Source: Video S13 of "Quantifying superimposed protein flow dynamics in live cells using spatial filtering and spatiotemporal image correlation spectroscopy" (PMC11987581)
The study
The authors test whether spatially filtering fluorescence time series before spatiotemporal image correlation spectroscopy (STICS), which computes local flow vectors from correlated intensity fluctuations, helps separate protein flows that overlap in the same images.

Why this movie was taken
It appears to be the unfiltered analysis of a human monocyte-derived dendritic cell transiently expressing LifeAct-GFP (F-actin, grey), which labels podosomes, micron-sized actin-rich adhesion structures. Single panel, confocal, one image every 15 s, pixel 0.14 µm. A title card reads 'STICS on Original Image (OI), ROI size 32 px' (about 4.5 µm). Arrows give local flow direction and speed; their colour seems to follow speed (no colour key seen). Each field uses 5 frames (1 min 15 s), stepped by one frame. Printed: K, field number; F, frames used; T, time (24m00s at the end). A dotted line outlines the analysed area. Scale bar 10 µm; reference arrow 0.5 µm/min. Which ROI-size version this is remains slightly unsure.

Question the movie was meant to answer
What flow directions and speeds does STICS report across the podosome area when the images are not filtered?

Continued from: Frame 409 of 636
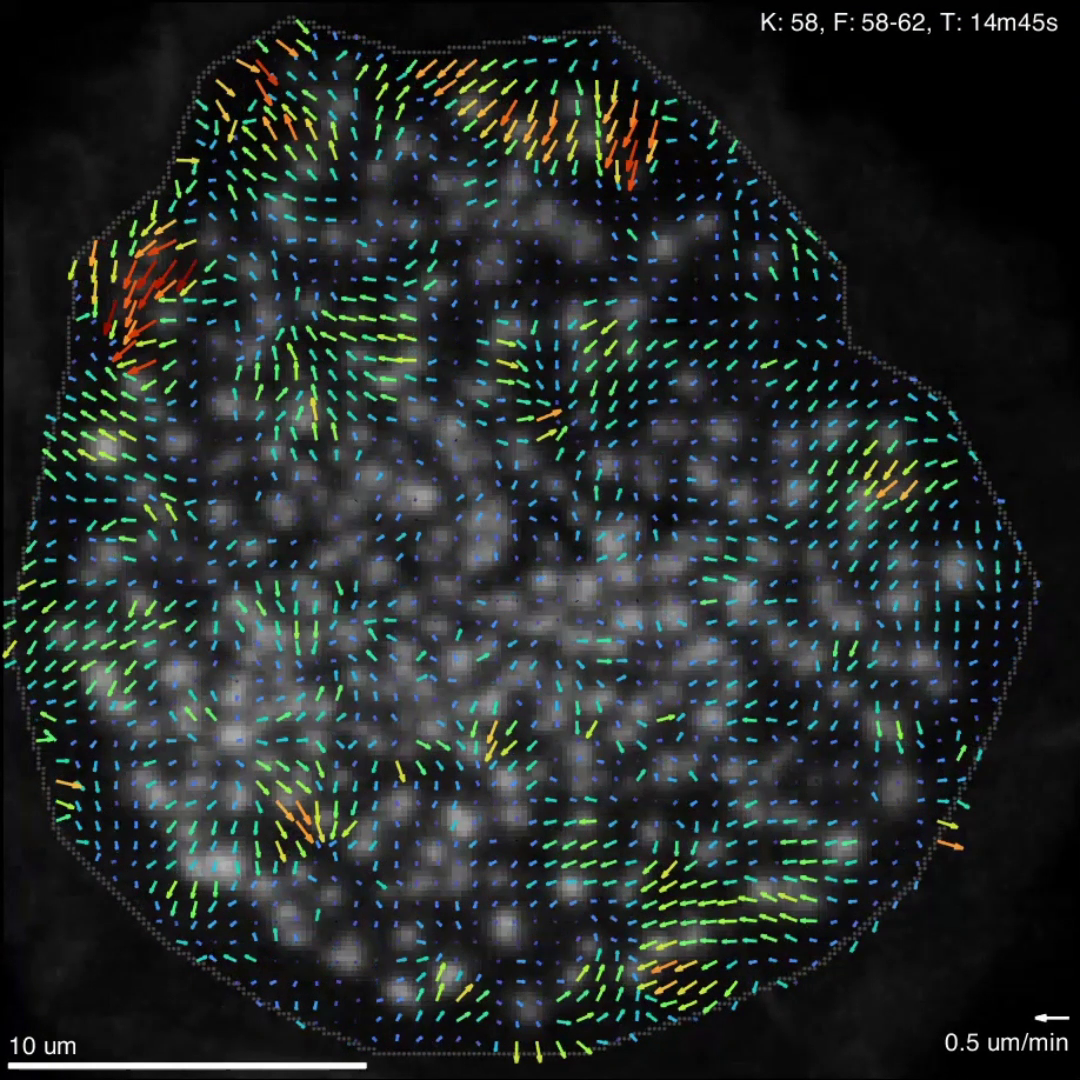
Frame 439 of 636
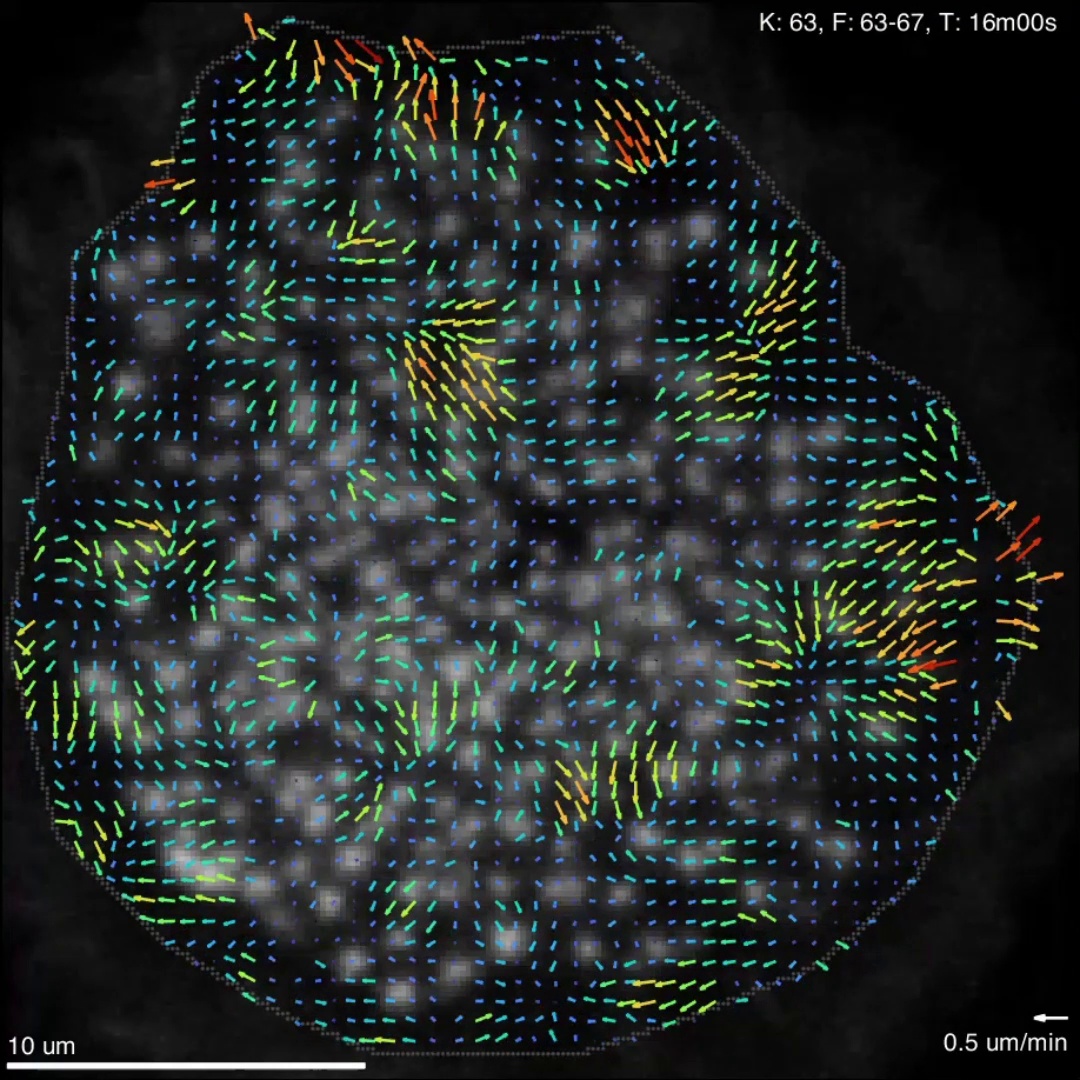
The dendritic cell loses podosomes from its right flank and rebuilds them at the left shoulder, in windows sharing no images. On the right flank, the core count falls from about 20 to 14 and actin signal drops by roughly two fifths by 16 min. Vectors strengthen from 15 min 30 s, running inward from the emptied area while those at the edge of the analysed area point outward. This split again favours core loss, although inward vectors also meet others from the cell interior, so pulling by linking filaments could contribute.

At the left shoulder, fast vectors die away by 15 min 45 s and small, slow cores occupy the area. Assembly may therefore have contributed alongside the poor fit I proposed. Just below, a bright core dims without clear displacement while vectors point outward.

Near the lower left, a bright core and its neighbours lose about two fifths of their actin. Vectors turn toward denser actin inside, peak around 15 min 15 s, then subside, as expected for a brief change in core distribution. Near the upper-right margin, fast inward vectors persist throughout; few cores lie there, so flow of thin actin from the cell border or weak-signal bias remains unresolved.

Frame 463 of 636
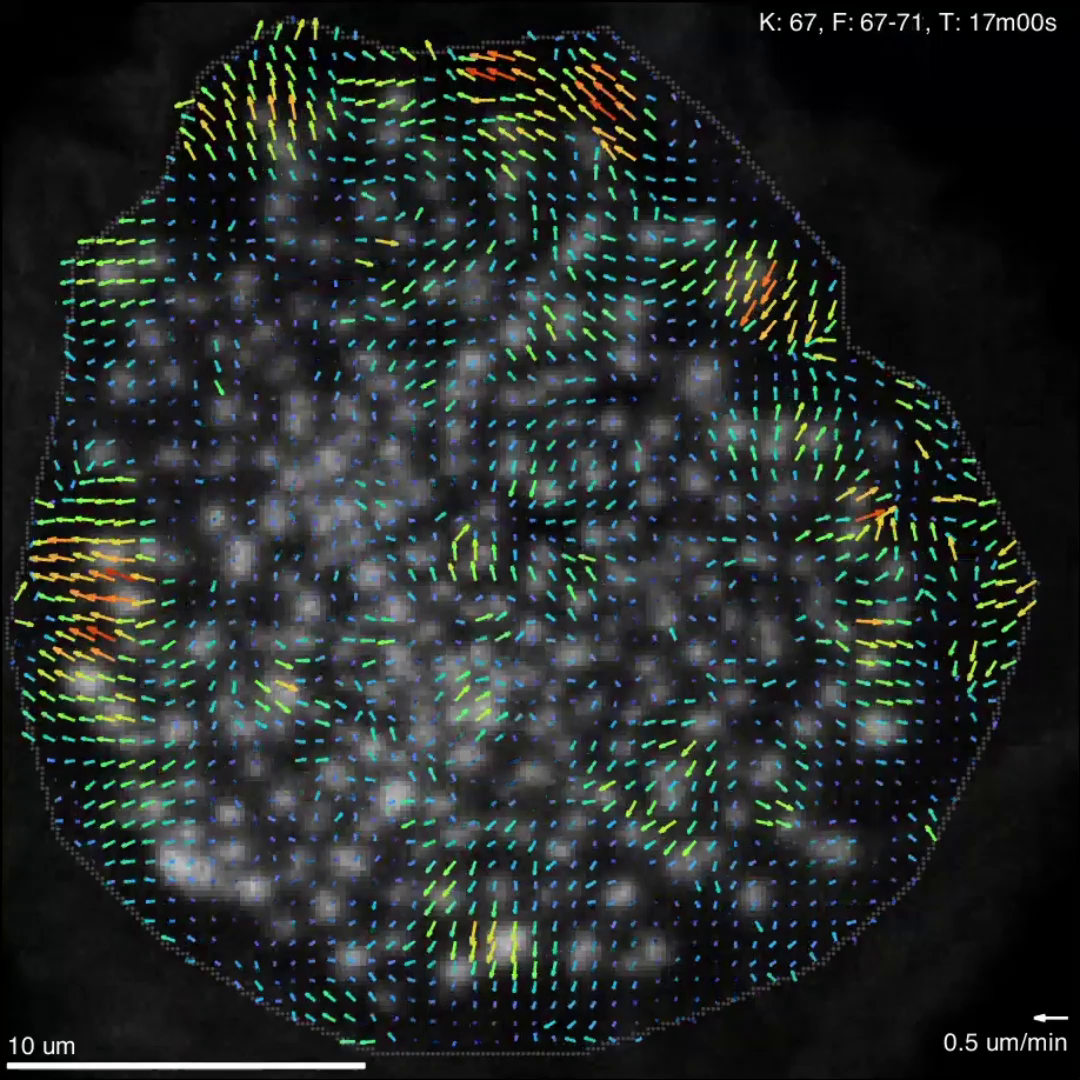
The dendritic cell partly rebuilds its right-flank podosomes, regaining about a third of the lost actin signal. Inward vectors fade, and by 17 min actin signal from the interior shifts outward while that at the edge of the analysed area shifts inward, meeting around a loose curve of newly distinct cores. This mirrors the earlier divergence, so local assembly explains the reversal best. A core-poor spot above the diffuse zone refills too: vectors converge on it, peak around 16 min 15 s, then collapse by 16 min 45 s as separate cores occupy it.

On the left flank, flow turns from mixed to outward, peaks near 16 min 45 s and remains strong. A core near the edge brightens by more than half there while shifting less than 0.2 µm. The regional vectors average almost 0.3 µm/min, so assembly outside, beside a sparse band behind, explains them better than drift.

At the upper-right end of the lobe, the inward vectors I described as persistent give way to fast outward ones, which argues against steady inward flow from the cell border there.

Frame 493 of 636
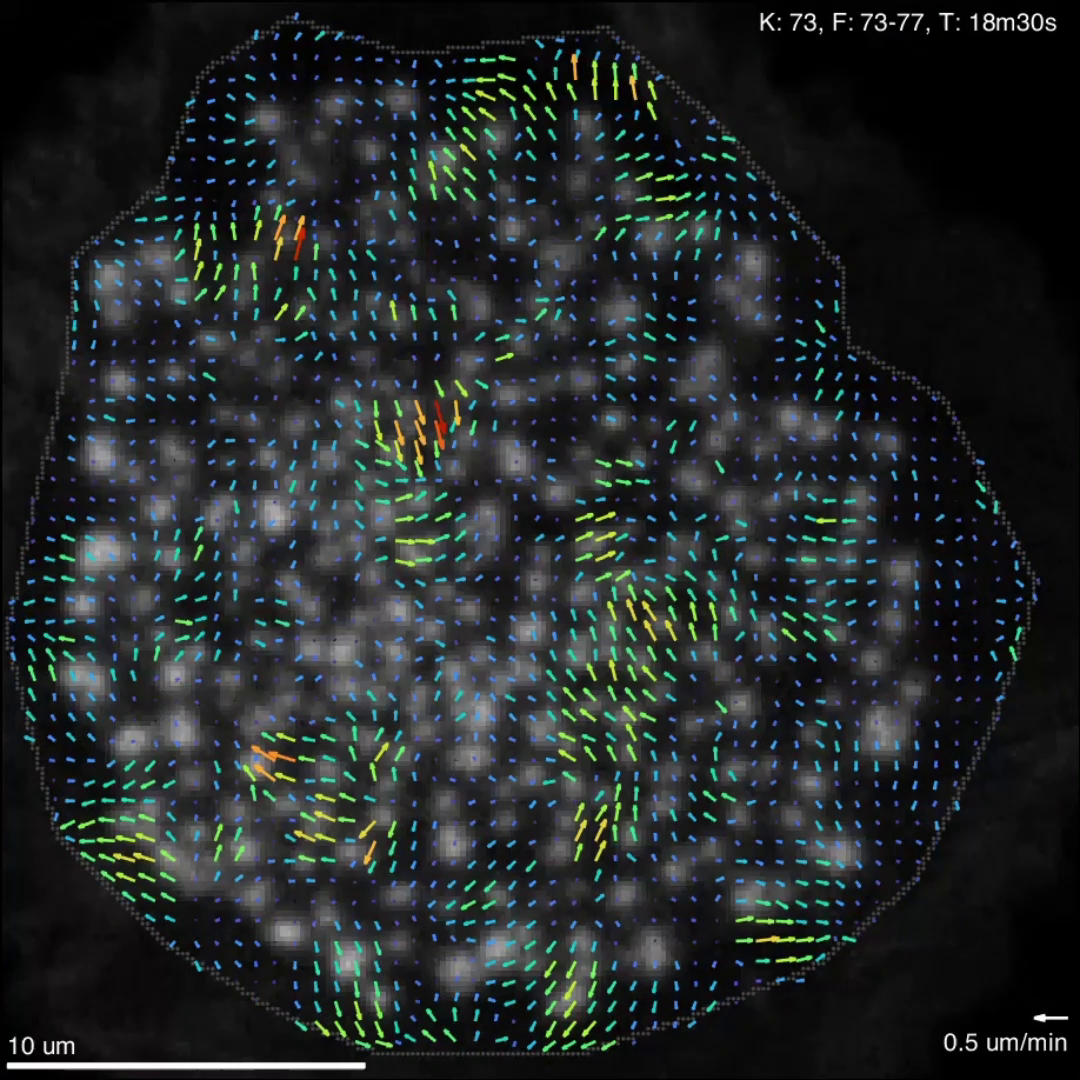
The dendritic cell rebuilds podosomes along both flanks and in the upper-left lobe, then shifts its fastest actin motion inward. On the left flank, outward vectors fade through 18 min, leaving a column of bright, slow cores near the edge. On the right flank, outward vectors peak around 17 min 30 s near a bright core, then subside around a line of distinct cores. The upper-left lobe also quietens as separate cores appear. Three sites ending this way strengthens assembly near the margin as a source of outward apparent flow, with little sign of lasting transport.

By 18 min most of the field is slow, yet 30 s later new patches appear, though these windows share three images. One borders a core-poor lane right of centre; another points into the diffuse zone's upper border, where actin has thinned and separate cores show. Core loss probably contributes, but contraction of linking filaments could too. At the lower left, the bright elongated group dims as nearby vectors turn outward, consistent with disassembly there.

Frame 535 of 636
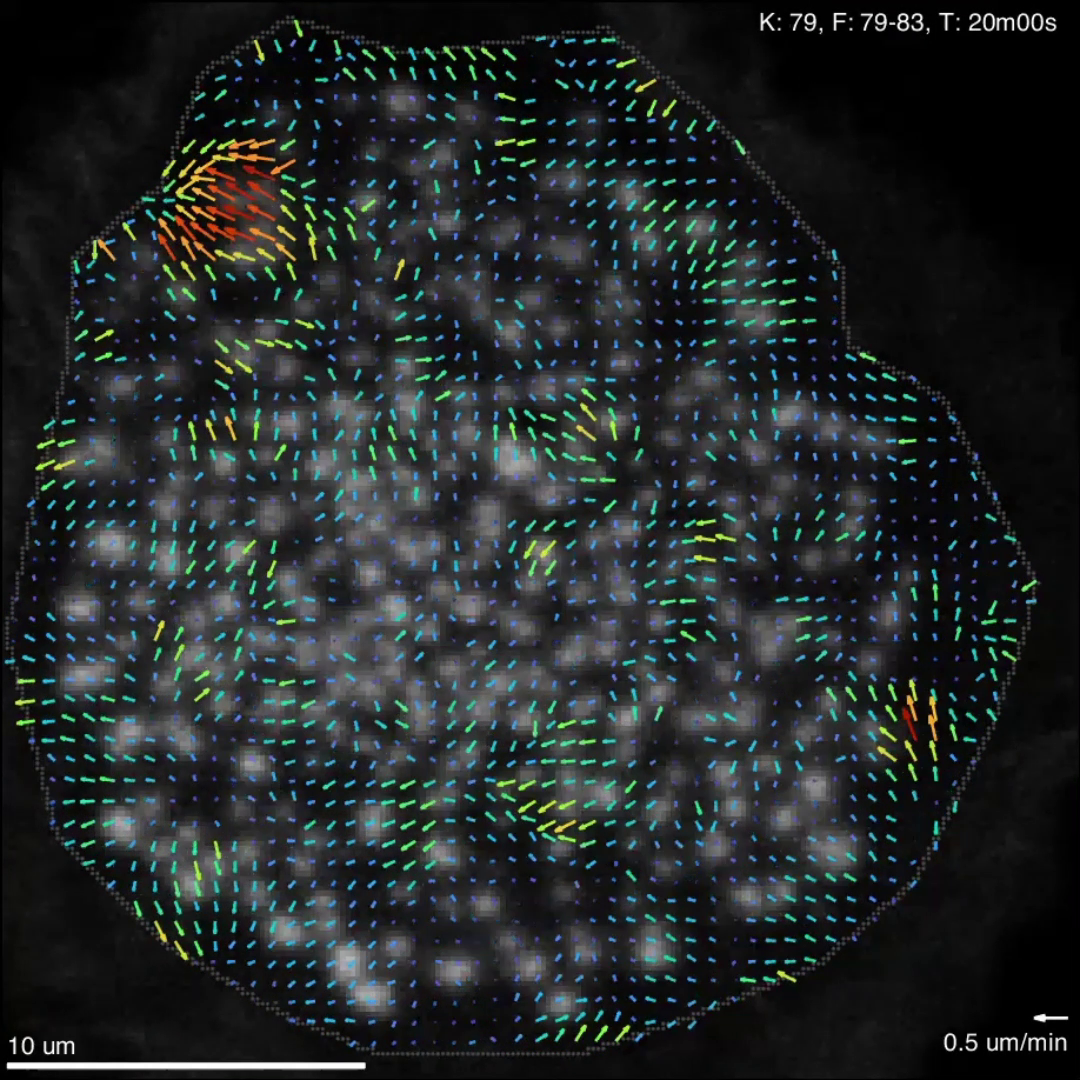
The dendritic cell clears bright podosomes from its left shoulder and spreads diffuse actin across the outer part of its upper-left lobe, in windows that share no images. Vectors build from 19 min, turn outward toward the lobe's margin and reach about 0.5 µm/min. Over the same interval the shoulder cores lose more than half their signal, while diffuse actin beneath the fastest vectors about doubles, roughly 3 µm away. The vectors here therefore follow a real outward gain of actin. Assembly of a residual network, or its pulling outward, could produce this, and core loss at the shoulder probably adds to it. The outline cannot show whether the cell's own edge moved.

On the right flank, outward vectors peak around 19 min to 19 min 15 s near the bright lower core, which has gone by 20 min. A smaller patch then points along the flank, again consistent with disassembly. The margin-near cores I linked to assembly were therefore short-lived.

The diffuse zone's upper border becomes brighter again as its earlier inward flow dies away, so that thinning was reversible. Bright cores at the bottom margin stay nearly still, showing that loss is local.

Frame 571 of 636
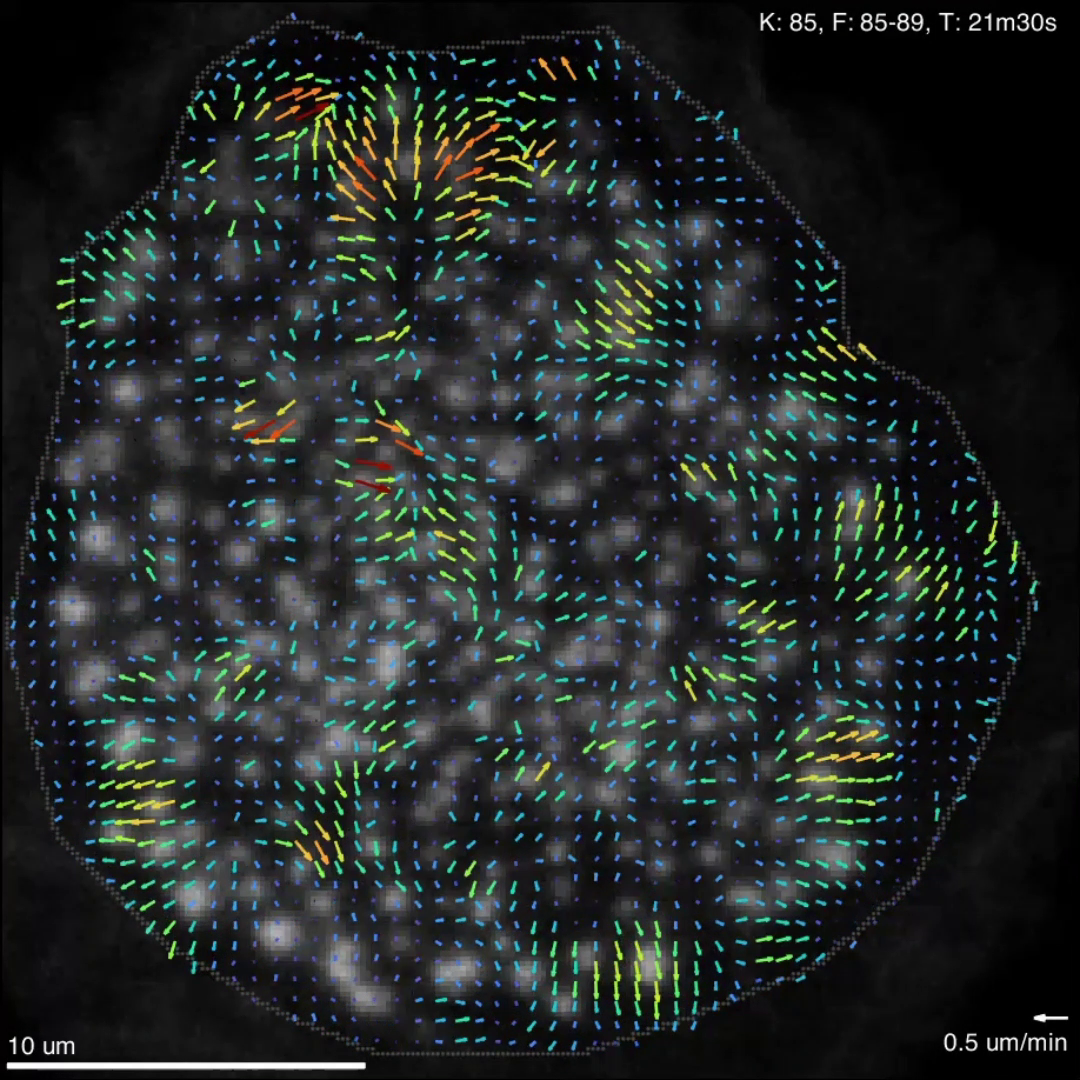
The dendritic cell shifts its strongest apparent flow from the upper-left lobe to the middle of the upper lobe, in windows sharing no images. The outward vectors I described strengthen through 20 min 30 s, swing toward the top margin, and by 21 min 15 s fan around a core-poor spot farther right. The diffuse actin beneath the original flow keeps brightening until about 21 min, then breaks into several dim cores, while the left shoulder regains most of its lost signal. A spreading network that assembles new cores explains the first site best; the later fan fits local core loss, though recoil could contribute.

The diffuse zone's upper border surges toward the upper lobe, peaking around 20 min 45 s, as actin fills part of the gap between them. That flow then collapses and fast vectors converge inside the zone. Its haze thins, so its cores stand out more clearly although their number hardly changes, probably through uneven actin turnover, possibly with contraction.

At the bottom margin, outward flow peaks around 21 min to 21 min 15 s at a persisting bright core. That core moves outward by about 0.3 µm in a minute, close to the speed of the vectors around it, and brightens as it does, so a short real drift contributes there.

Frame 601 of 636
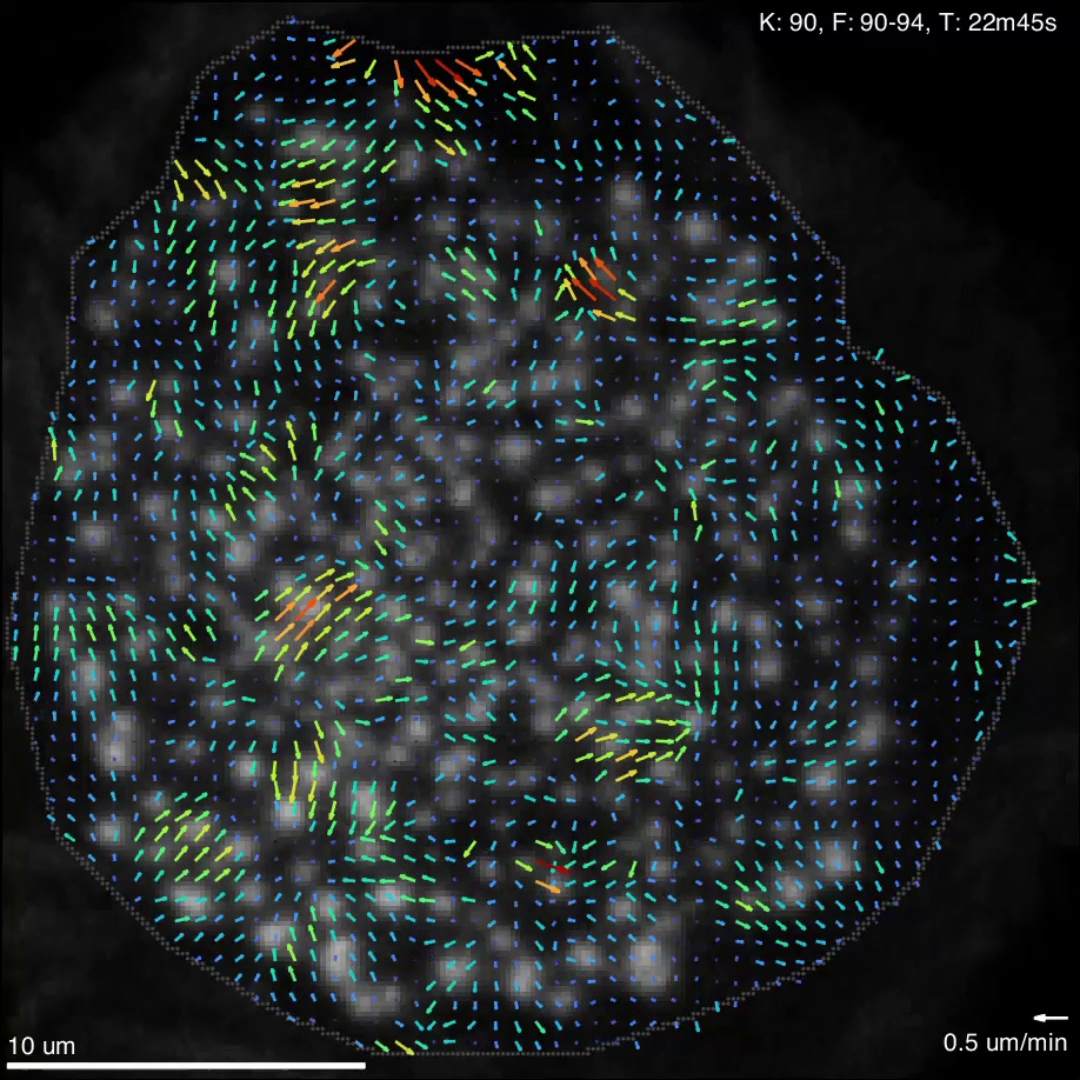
The dendritic cell breaks up a dense actin band between its former diffuse zone and the lower-left margin, in windows sharing no images. Outward vectors build below the band from 21 min 45 s, reach about 0.5 µm/min around 22 min 15–30 s, then weaken as separate cores appear in the previously dim gap. Meanwhile, inward vectors grow on the band's upper side, so actin signal diverges across it. Core loss in the band paired with assembly beside it explains both the sequence and the speed, though myosin-driven recoil of linked cores could contribute.

The upper-lobe fan collapses within about 30 s and actin returns to its left side, another local refilling. The fast convergence in the diffuse zone also ends, leaving mostly slow cores.

On the left flank, outward vectors peak around 22 min and fade, leaving a bright elongated core near the edge. The persistent bottom core shifts back inward by about 0.3 µm, and the vectors around it turn inward too, while its brightness changes little. It therefore rocks about one position rather than travelling, as a core held between opposing pulls would, although asymmetric actin gain and loss could look the same.

